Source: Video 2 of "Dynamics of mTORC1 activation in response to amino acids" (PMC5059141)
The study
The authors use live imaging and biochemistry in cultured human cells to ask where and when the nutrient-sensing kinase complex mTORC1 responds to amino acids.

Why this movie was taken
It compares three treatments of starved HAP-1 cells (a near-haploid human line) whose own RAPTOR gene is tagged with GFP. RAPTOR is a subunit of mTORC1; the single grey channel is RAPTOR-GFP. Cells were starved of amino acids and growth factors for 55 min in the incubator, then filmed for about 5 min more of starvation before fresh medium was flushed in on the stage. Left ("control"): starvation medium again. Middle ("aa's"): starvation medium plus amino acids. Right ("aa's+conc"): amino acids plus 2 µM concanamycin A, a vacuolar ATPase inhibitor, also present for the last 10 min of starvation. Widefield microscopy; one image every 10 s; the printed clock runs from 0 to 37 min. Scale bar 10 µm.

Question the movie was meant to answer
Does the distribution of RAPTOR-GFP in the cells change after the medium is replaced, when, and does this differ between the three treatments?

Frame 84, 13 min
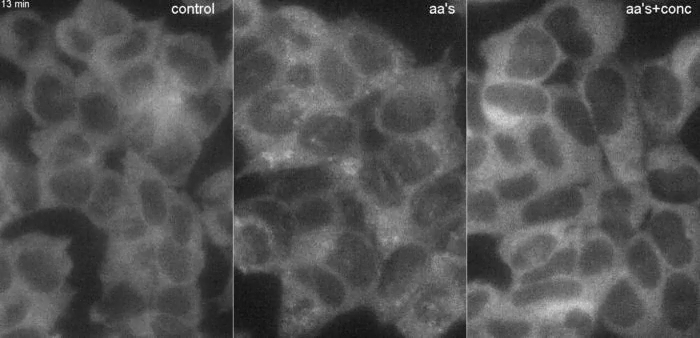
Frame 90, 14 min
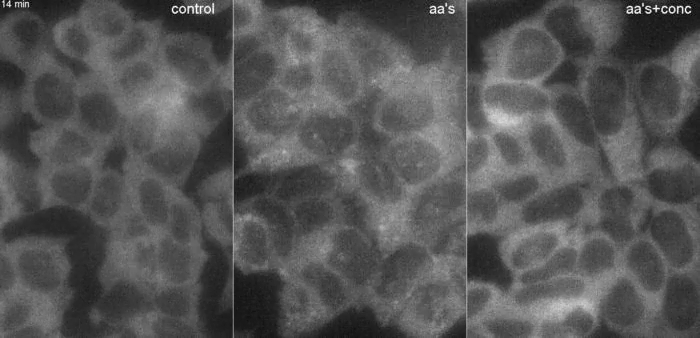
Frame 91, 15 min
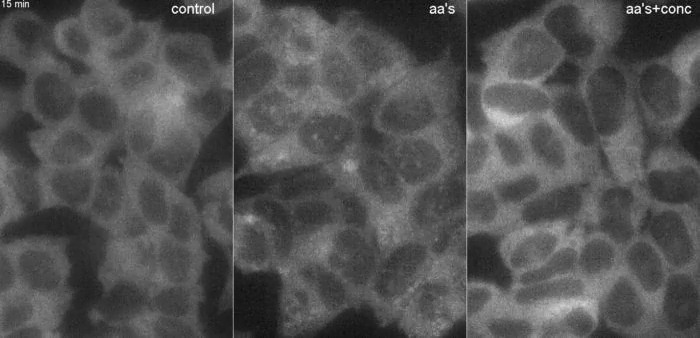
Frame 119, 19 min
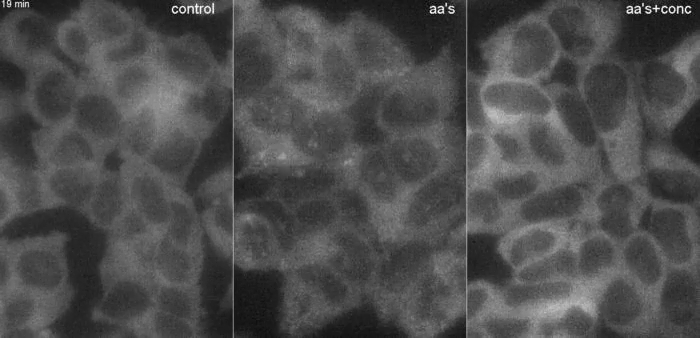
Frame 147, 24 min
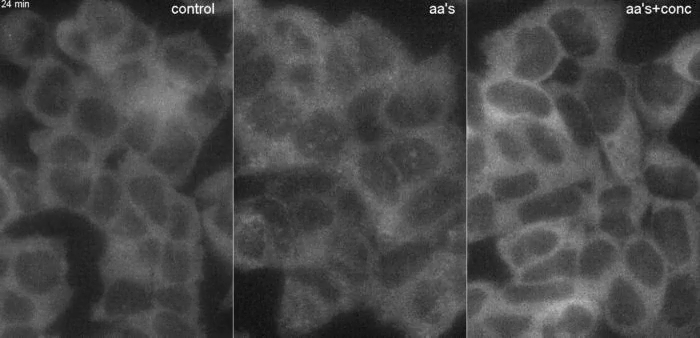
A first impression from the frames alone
RAPTOR leaves its puncta within minutes although amino acids are presumably still present, then settles at a low non-zero level. Seen: puncta are strongest around frames 58-77, clearly weaker by frames 84-96, and sparse but present to the end. The background only asks whether the distribution changes. An overshoot followed by a weak plateau suggests adaptation. Inference: the early state may be a hypersensitive response of starved cells, with feedback from active mTORC1, Rags switching back, or a falling luminal amino acid stimulus ending it. Established: loss of RAPTOR from lysosomes does not by itself show loss of kinase activity. Dimming and focus changes reduce visibility but do not readily explain the early fast drop, because nuclear outlines stay readable.

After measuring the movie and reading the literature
Nutrient sensor visits lysosomes only briefly after feeding
When starved cells get amino acids back, a subunit of the growth-controlling complex mTORC1 gathers on lysosomes within minutes and then mostly leaves over the next ten or so minutes, which is the main published result of the paper this movie comes from.

mTORC1 is thought to be switched on at the lysosome, so how long it stays there matters. The first reader saw RAPTOR-GFP gather in dots after amino acids return, then leave within minutes, and suggested adaptation or feedback. Why it leaves cannot be tested here: no movie includes a kinase inhibitor, a second pulse, or a measure of amino acids inside lysosomes after normal feeding.

The rise and fall itself is real. The spot index of the amino acid field climbs from about 0.3 to 1.25 at clock 10-11 min and is half-way back by frame 84; control and concanamycin fields show no peak. Simulated bleaching does not reproduce the fall, and nuclear edges stay sharp during its first part. The response is patchy: 8 of 18 tiles rise, 4 of those 8 lose more than half by frames 96-130, and 3 of 17 control tiles pass the same test, so tiles prove little. A disturbance at frames 89-90 softens later images. At matched sharpness only two late windows are available; they sit low but above baseline. A flat plateau is not shown.

Video 1 is the stronger test because lysosomes are marked. Objects with RAPTOR more than 1.5 times its surroundings go from 3 of 72 to 26 of 62, then 9 of 76, while the lysosomes remain visible. This is one widefield field, with objects pooled over frames. Video 3 repeats the transient weakly; one of its measures returns to baseline and others do not. Video 4, with an analogue that accumulates in lysosomes, shows no fall.

The paper already reports all this: transient in the abstract, plotted in Figs 4A and 5B, repeated for endogenous mTOR in HEK-293, with a model of active mTORC1 leaving lysosomes.

A brief luminal amino acid signal is the best inferred cause, since RAPTOR stays when the analogue is used. The analogue is chemically different and its mixture richer. Feedback is less likely: residence persists with strong kinase activity, though feedback exists in TSC2-null cells. Overshoot above the fed state is contradicted in HEK-293 and favoured in HAP-1 stills. In HEK-293 phospho-S6K is itself weak by 30 min, so 'still active' is best limited to these HAP-1 cells. The nearest later paper opened supports active non-lysosomal mTORC1.

Conclusion: a correct rediscovery of the paper's headline result, with the mechanism open.

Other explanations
1. Bleaching. Against: simulation leaves the index unchanged; ring-normalised Video 1 still falls. 2% as main cause.
2. Focus or lysosomes leaving the plane. For: disturbance at frames 89-90, softer edges afterwards, only 2 late windows match peak sharpness. Against: fall starts before it at steady edge index; marked lysosomes stay visible in Video 1. 5% as main cause; probably lowers the late level.
3. Feedback from active mTORC1. For: precedent in TSC2-null renal cells. Against: under analogue plus arginine phospho-S6K is strong at 30 min yet RAPTOR stays (Fig 6B,F); the decline begins while phospho-S6K is barely seen (Fig 5A). Untested with an inhibitor. 15%.
4. Release as a step of the activation cycle, possibly with RagA (authors' model). For: RagA still bound at 20 min, lower at 30 min (Fig 5G). Against: does not alone explain sustained analogue response. 30%.
5. Overshoot of starved cells above the fed level. For: fed RAPTOR-GFP HAP-1 cells look diffuse (Fig 3A). Against: in HEK-293 the fed mTOR level (about 4) exceeds the re-stimulated peak (about 2) (Fig 1C). Undecided.

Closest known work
PMC5059141 (source; opened): same cells, same movie, same conclusion, with counts, blots and model. Nothing in the observation is left as new; only a direct feedback or second-pulse test is missing there.
PMC11567901 (2024; passages opened): active non-lysosomal mTORC1, with lysosomal mTOR depending on locally released amino acids. Same separation of place and activity; differs in hours-scale perturbation and fixed cells rather than a minutes-scale live transient.
PMC9649702 (2022; passages opened): mTORC1-dependent feedback on FLCN-RagC; rapamycin restores lysosomal mTORC1 in TSC2-null cells. Same feedback idea; differs in cell state and time-scale.
PMC3908400 (not opened; title and abstract start): amino acids act without changing Rag nucleotide charging; relevant to the Rag-switching inference only.

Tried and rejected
Raw spot counts and area above a fixed contrast rise late in every panel with noise and cell edges; top-20 contrast in the control was edge-dominated. Tile test: 3 of 17 control tiles pass, so it is not used as proof. Video 3: skew peaks (aa -0.6 -> -0.35; aa+GF -0.2 -> +0.04 at frame 58) and returns by frame 76, but p99.7 and area stay up or noisy. No repeated frames; only the frame 89-90 disturbance. Literature searches on transient recruitment, Torin and feedback, affinity switch and biphasic response found no closer live-imaging study. My earlier remark that the analogue is a methyl ester is withdrawn after seeing its structure.

